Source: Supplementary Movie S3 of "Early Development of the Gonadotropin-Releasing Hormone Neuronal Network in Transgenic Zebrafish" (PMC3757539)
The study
The authors use confocal timelapse imaging of live transgenic zebrafish embryos, with cell counts, immunostaining and electrophysiology, to study the early development of neurons that make gonadotropin-releasing hormone 3 (GnRH3).

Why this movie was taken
It follows the preoptic area and hypothalamus region in one live, untreated GnRH3:EMD embryo mounted in agarose. Green is Emerald GFP driven by the GnRH3 promoter, so it marks cells with promoter activity and their processes; the paper notes that not every green population in this line (for example in the retina) is verified as GnRH3 neurons. Single panel, apparently a ventral view of the head; terminal nerve clusters can also be in such views, but clusters are not labelled in the frames shown. Frames are z-stack projections (0.5 µm steps), taken every 15 or 30 min. The title card says 23-44 hpf (hours post fertilization), the caption 25-44 hpf; age is printed at the top. Scale bar 50 µm.

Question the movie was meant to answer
Where and when do green cells appear, and do their number, positions and processes change over time?

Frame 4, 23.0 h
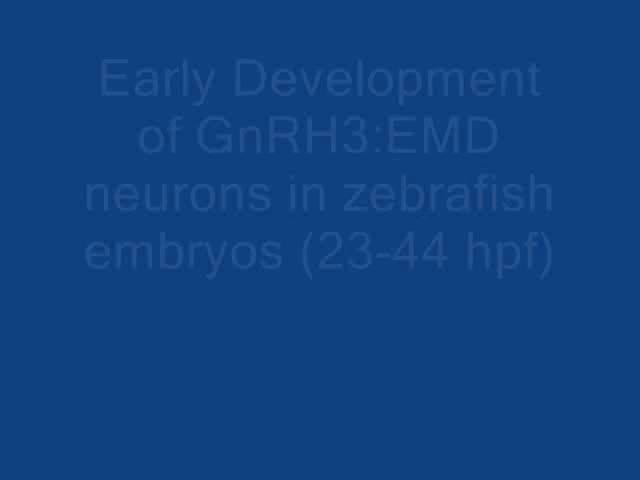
GnRH3 neurons are the peptide-secreting cells that, in fish, come to link the forebrain to reproduction: hypothalamic and preoptic cells send axons toward the pituitary, where GnRH promotes gonadotropin release, while terminal nerve cells near the olfactory region project widely and are thought to modulate sensory and behavioural state. In zebrafish, other work places early GnRH3 cells near the olfactory placodes around the end of the first day, with some later found along a route through the ventral forebrain to the hypothalamus. How much of that final pattern comes from migration, and how much from cells switching on the gene where they sit, is harder to settle from fixed embryos.

In this live embryo, the GnRH3 promoter drives Emerald GFP, so a cell becomes visible only after the promoter has been active long enough for fluorescent protein to accumulate and mature. A newly visible cell could therefore be newly differentiated or newly arrived, and reporter alone does not prove GnRH3 identity. Following the preoptic-hypothalamic region should show when cells light up, whether they move, and when they extend processes.

No tissue is visible yet: this frame is only the title card, announcing 23–44 hpf, so the embryo's starting state remains unknown.

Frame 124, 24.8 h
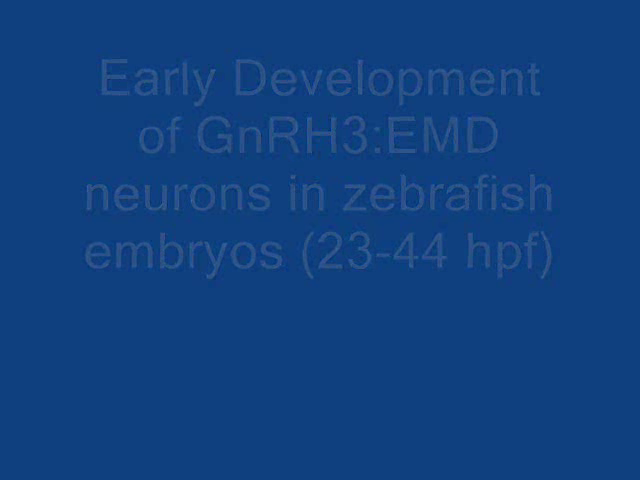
The embryo has still not been shown, so nothing can be said about whether its GnRH3 promoter is active yet: the whole interval is the title card, now fading out. The hour labels here come from frame number and do not represent elapsed development, so this stretch is not evidence of a silent period before the reporter comes on.

The first tissue frame should therefore be read by its own printed age. If Emerald-positive cells are already present there, their promoter must have switched on earlier, since the fluorescent protein needs time to be made and mature, and the movie will have missed their onset. Only cells that appear later, in tissue that was dark and in view beforehand, can be timed, and even those could have moved into the imaged depth rather than begun expressing in place.

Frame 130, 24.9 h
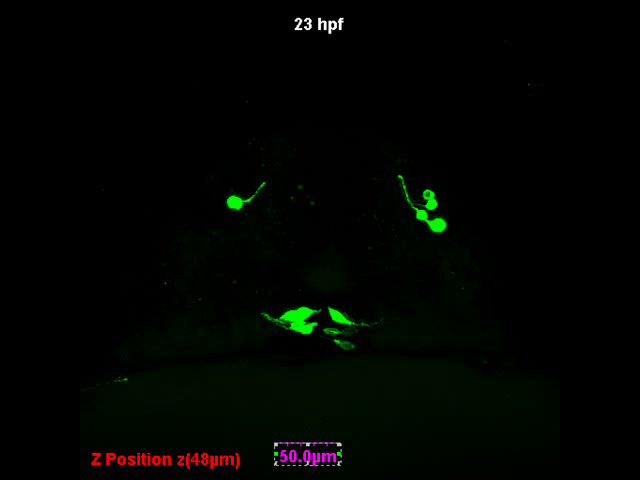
By 23 hpf on the movie's own clock, the promoter has already switched on in separate places, so this recording misses the first onset. Paired groups flank the midline, with one Emerald-positive cell on one side and about four on the other. These rounded cells have begun neuronal differentiation: both groups already send thin processes obliquely toward the midline, about 20 µm long from the single cell and 30 µm or more from the larger group. They are most likely terminal nerve cells, because the terminal nerve cluster in the same paper's other movie has the same round somata and a single forward process at this age.

A third group straddles the midline some 85 µm away, beside what is probably the yolk. Its cells are spindle-shaped, with processes running laterally. In other work on this line, terminal nerve and hypothalamic cells both appear around 20 hpf and are the two populations counted in ventral view at 25 hpf (PMC4122407), so this is probably the hypothalamic group, though no second marker confirms it. No labelled cells bridge the gap, which is compatible with separate origins but doesn't exclude earlier migration before labelling.

Uneven numbers and faint cells beside bright ones suggest that cells accumulate reporter asynchronously, or that expression is mosaic.

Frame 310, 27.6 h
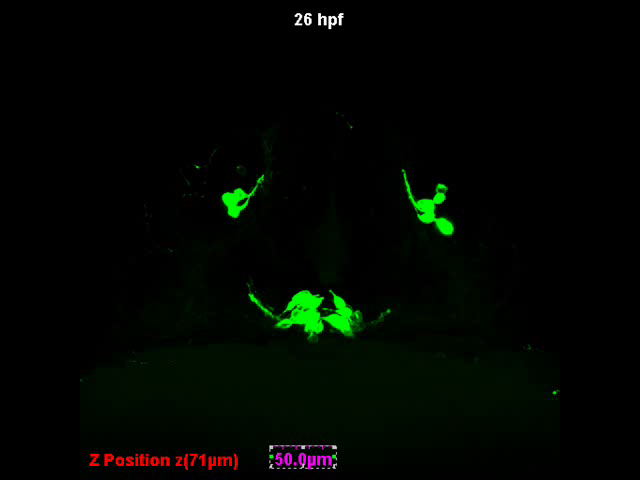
Between 23 and 26 hpf by the movie's clock, the midline group recruits cells while its neurites grow. Dim, ring-like cells appear at its edges and against the yolk side, and some brighten over successive time points, as expected if neighbours switch on the promoter in place; daughters of bright cells would probably inherit more Emerald. The imaged depth apparently increased until 24.5 hpf, but faint cells kept appearing afterward, so added depth isn't the whole explanation. No labelled cells cross from the paired groups, though unlabelled cells could still have migrated in.

The midline cells' lateral processes lengthen and curve away from the yolk, further on one side, and fine processes now span the gap between the two halves. This favours neurons over migrating cells, with axons probably following early forebrain tracts.

The single-cell paired group becomes about three cells, through new expression or division, and gains a second process. Both sides' processes end near their original reach, perhaps pausing at a target or choice point.

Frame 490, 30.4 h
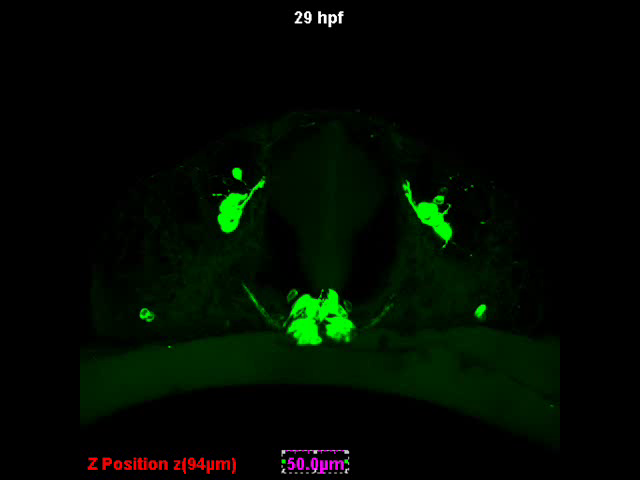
From 26 to 29 hpf on the movie's clock, cells continue switching on the promoter, now in new places too. Near one paired group, a faint ring-like cell at 26 hpf is bright in almost the same spot at 27 hpf. The 26.5 hpf image merely repeats the 26 hpf one, and imaging reaches deeper by 27 hpf, so this jump could be a cell filling with reporter or one more fully captured. Isolated cells also appear far laterally, on one side from about 27 hpf and faintly on the other at 28 hpf. The second brightens about fivefold in the next hour without deeper imaging, which is better evidence of reporter accumulating in a cell. Trigeminal identity looks doubtful: in the same paper's trigeminal movie, those neurons are labelled by 17 hpf and soon carry long axons, whereas these cells are round and show no long process.

The midline group packs into a narrower, two-lobed cluster, probably through soma rearrangement and added cells, though a changed viewing angle could contribute. New dim cells flank it, while its lateral processes become more nearly equal as the shorter one extends. The paired groups gain cells and short outward processes, but their main processes still end about 25 µm from the somata, beside the central tissue, consistent with a pause at the forebrain's edge.

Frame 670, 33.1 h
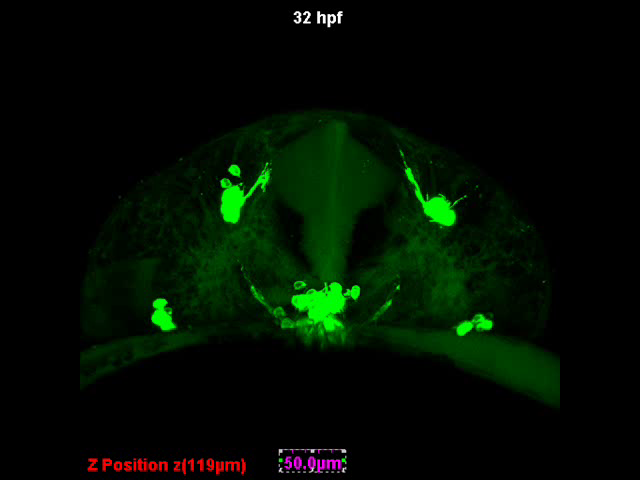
The lateral groups recruit quickly between 29 and 32 hpf on the movie's clock, growing from one or two cells to about three or four per side. New ring-like cells light up beside established ones and brighten even after imaged depth falls, favouring local promoter activation, though division could contribute.

The paired groups' processes thicken, as if more axons are joining a shared bundle, and the pause ends on both sides after about 30.5 hpf. Instead of crossing the central tissue, the axons advance along its edge. On one side, a thin strand reaches forward by about 13 µm in half an hour, then draws back partway by 32 hpf while the bundle splays into several fine tips. The other side lengthens more steadily, from about 25 to nearly 50 µm. Growth cones are probably exploring the forebrain boundary. The somata draw into compact clusters.

In the midline group, dim cells brighten at the flanks, including beside one lateral process, and one soma now projects outward, perhaps dispersing locally. Its yolk-side portion fades into streaks as the yolk edge shifts, so shadowing or head rotation may explain this better than cell loss.

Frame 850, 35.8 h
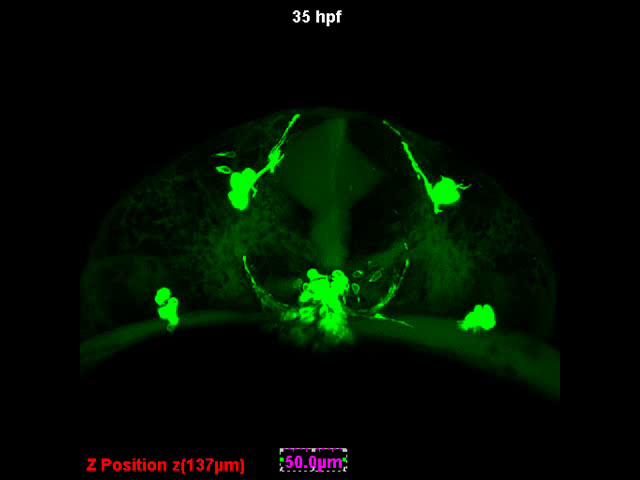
Between 32 and 35 hpf on the movie's clock, the paired groups switch from exploring to bursts of axon growth. On one side, several splayed tips give way to a leading process that pushes forward about 20 µm by 33 hpf, falls back slightly with branched tips at 34 hpf, then reaches the front of the head by 35 hpf. Its partner extends from about 48 to 61 µm by 33.5 hpf and then nearly stops, with a swollen, probably growth-cone tip at 34 hpf. Both bend toward the midline without meeting, as if following a commissural route. In other work, terminal nerve GnRH3 fibres reach the anterior and postoptic commissures (PMC8874799), so this fits that identity without proving it.

The midline group's lateral processes become nearly matching arcs, and a new process runs outward along the yolk side from about 34 hpf. Dim cells now lie separated from the cluster's flank, suggesting short-range dispersal or new expression. Rounded somata reappear on the yolk side, supporting the view that the earlier fading wasn't cell loss, though deeper imaging may help reveal them. Lateral groups brighten more than they expand.

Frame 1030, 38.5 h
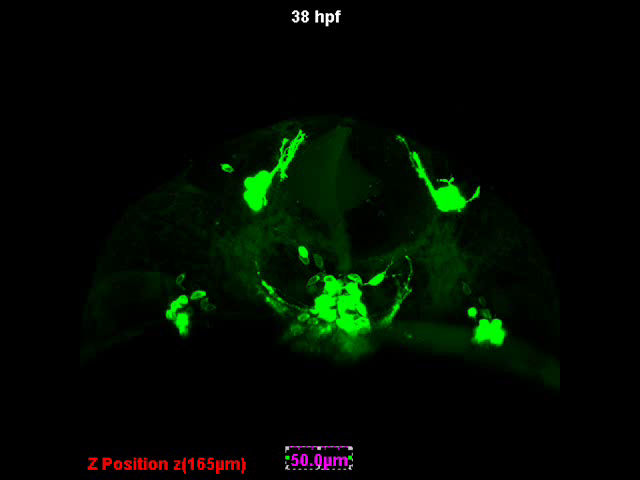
Between 35 and 38 hpf on the movie's clock, cells just outside the midline cluster mature where they sit. On one side, a dim spindle-shaped cell brightens by 36 hpf, then extends a thin process outward until it nears the lateral arc by 38 hpf; its target is still unclear. On the other, a faint ring-like cell about 25 µm from the cluster brightens almost in place, even as imaged depth falls between 36 and 37 hpf. Of the earlier alternatives, this favours local promoter activation over dispersal, though migration before labelling remains possible.

The lateral groups resume recruitment: new dim cells appear beside both from about 36 hpf, and some brighten.

The paired groups' axons stop gaining ground. On one side the leading process shortens by roughly 15 µm between 35 and 37 hpf, leaves loose beads beyond its end, and frays into several strands. This is probably partial retraction, since the spacing between the groups shrinks too little for head rotation to explain it. The partner holds its length until about 36 hpf and then also falls back slightly. Short outward processes repeatedly change shape, suggesting growth cones are exploring again. The midline group's yolk-side process is no longer visible; it may have retracted or left view.

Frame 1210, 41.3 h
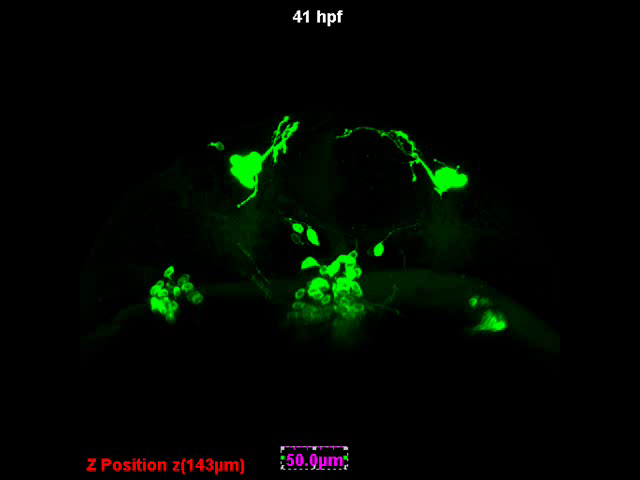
Between 38 and 41 hpf on the movie's clock, the two paired groups break symmetry. On one side, axons explore with splayed tips until 40 hpf, then a leading strand advances roughly 20 µm in half an hour and curves to about the midline by 41 hpf. The spacing between the groups barely changes, so head rotation explains little of the jump. This strengthens the commissural-route reading, though crossing isn't shown. The partner's axons remain frayed and keep about the same length, but from about 40 hpf its somata send a longer process backward.

Beside the midline cluster, dim cells brighten nearly in place, and another faint one appears. Opposite them, the spindle-shaped cell rounds up while its process passes the lateral arc and grows on forward and outward, so it is not simply joining that tract. Its gap from the cluster widens by only a few micrometres, as does that of the cells opposite, so a tilting head explains this better than migration.

One lateral group gains several ring-like cells despite shallower imaging, favouring promoter activation. Its counterpart blurs and the lateral arcs fade, probably from reduced depth and shifting yolk rather than degeneration. The yolk-side process is back at 38.5 hpf, so it may simply have left view.

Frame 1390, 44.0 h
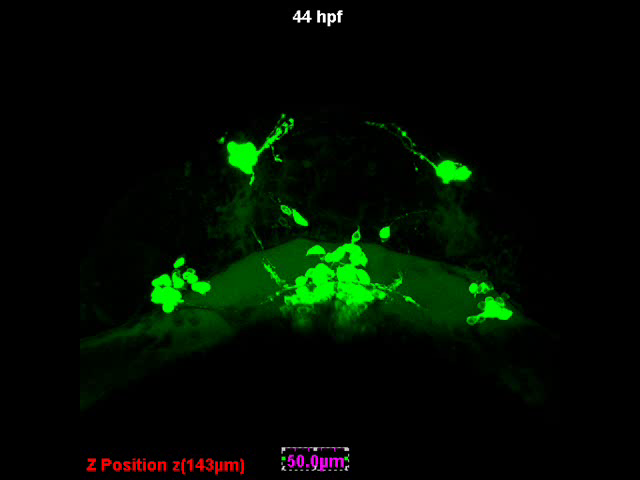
Between 41 and 44 hpf on the movie's clock, the paired groups' axons are still testing routes. The strand that reached the midline is gradually lost from its far end, by about 20 µm, and becomes beaded. The spacing between the two groups hardly changes, and the end does not reappear when the whole image brightens at 43.5 hpf, so it has probably retracted and a commissure is still not shown. Its partner stays frayed, loses most of its backward process within half an hour, and keeps a side branch that changes shape.

At the front of the midline cluster, one ring-like cell with a thin forward process comes to stand clear of its neighbours, by about 10 µm at 42.5 hpf. The spindle-shaped cell beside it keeps the same spacing from it and shifts with it, and both gaps partly close again by 43.5 hpf. The head is therefore probably tilting, separating cells at different depths in this view, and this is not good evidence of migration. No labelled cell is seen travelling between groups.

The midline cells' sudden brightening at 43.5 hpf isn't promoter activation, because yolk and background brighten too. The lateral arcs return and the blurred lateral group resolves into cells, supporting the earlier view that neither was degenerating. Outward processes beside the yolk may be newly grown or newly revealed.

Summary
GnRH3 neurons link the forebrain to reproduction and probably to sensory state. Here Emerald reports when cells activate the GnRH3 promoter and how they wire up. By 23 hpf on the movie's clock, small paired groups (one cell versus about four) and a midline group near the yolk are already labelled, with processes. They are most likely the terminal nerve and hypothalamic populations, which in this line appear around 20 hpf (PMC4122407). From 23 to 32 hpf, the midline group enlarges as dim neighbours brighten, and its lateral processes become arcs. Far-lateral groups become visible from about 27–28 hpf and gain many cells by 44 hpf. Their late, rounded cells without long axons fit poorly with trigeminal neurons, which the same paper's trigeminal movie shows labelled by 17 hpf.

The paired groups send axons to the edge of the central tissue. The axons pause until about 30.5 hpf, advance in bursts to about 35 hpf, then partly retract and fray. One strand reaches about the midline by 41 hpf but is some 20 µm shorter by 44 hpf, so no commissure is shown. From 35 hpf, single cells mature in front of the midline cluster.

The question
The movie answers this partly. Labelled cells appear in paired, midline and far-lateral groups (23 and 32 hpf frames), and all gain cells by 38–44 hpf. Processes clearly lengthen, branch and retract. Each group largely keeps its place, and no labelled cell is seen travelling between groups. Late gaps opening in front of the midline cluster are shared by several cells and partly close again, as a tilting head would produce. Several dim cells brighten almost in place without deeper imaging, favouring local promoter activation, but cells could migrate before labelling. Onset in the first groups was missed. Exact counts are uncertain because cells overlap and saturate, and imaged depth rises from 48 µm to as much as 165 µm and also falls. The 26.5 hpf image repeats 26 hpf. Group identities are not confirmed by a second marker, and this is one embryo.

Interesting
1. The paired groups start unequal but both become compact clusters by 32 hpf. Promoter onset may vary randomly within equivalent left and right pools, or the reporter may be mosaic. The inequality is clear, its cause unknown. Counting cells in many embryos, alongside in situ hybridization for endogenous gnrh3, would separate these.

2. Axons pause beside the central tissue, then advance and withdraw in bursts with splayed tips, not in step on the two sides. The same paper's terminal nerve movie also shows tips that branch and change course. The forebrain edge may be a choice point where growth cones await guidance cues. I am moderately confident of the pauses, less so of their cause. Faster imaging with a tract marker, plus disruption of Slit–Robo or netrin signalling, would test this.

3. Single teardrop or spindle-shaped cells lie in front of the midline cluster on both sides by 44 hpf, some with a process pointing away from it. Because they brighten where they sit and shift together, differentiation in place seems likelier than dispersal, with moderate confidence. Photoconverting cluster cells and tracking them, with GnRH3 immunostaining, would decide origin and identity.

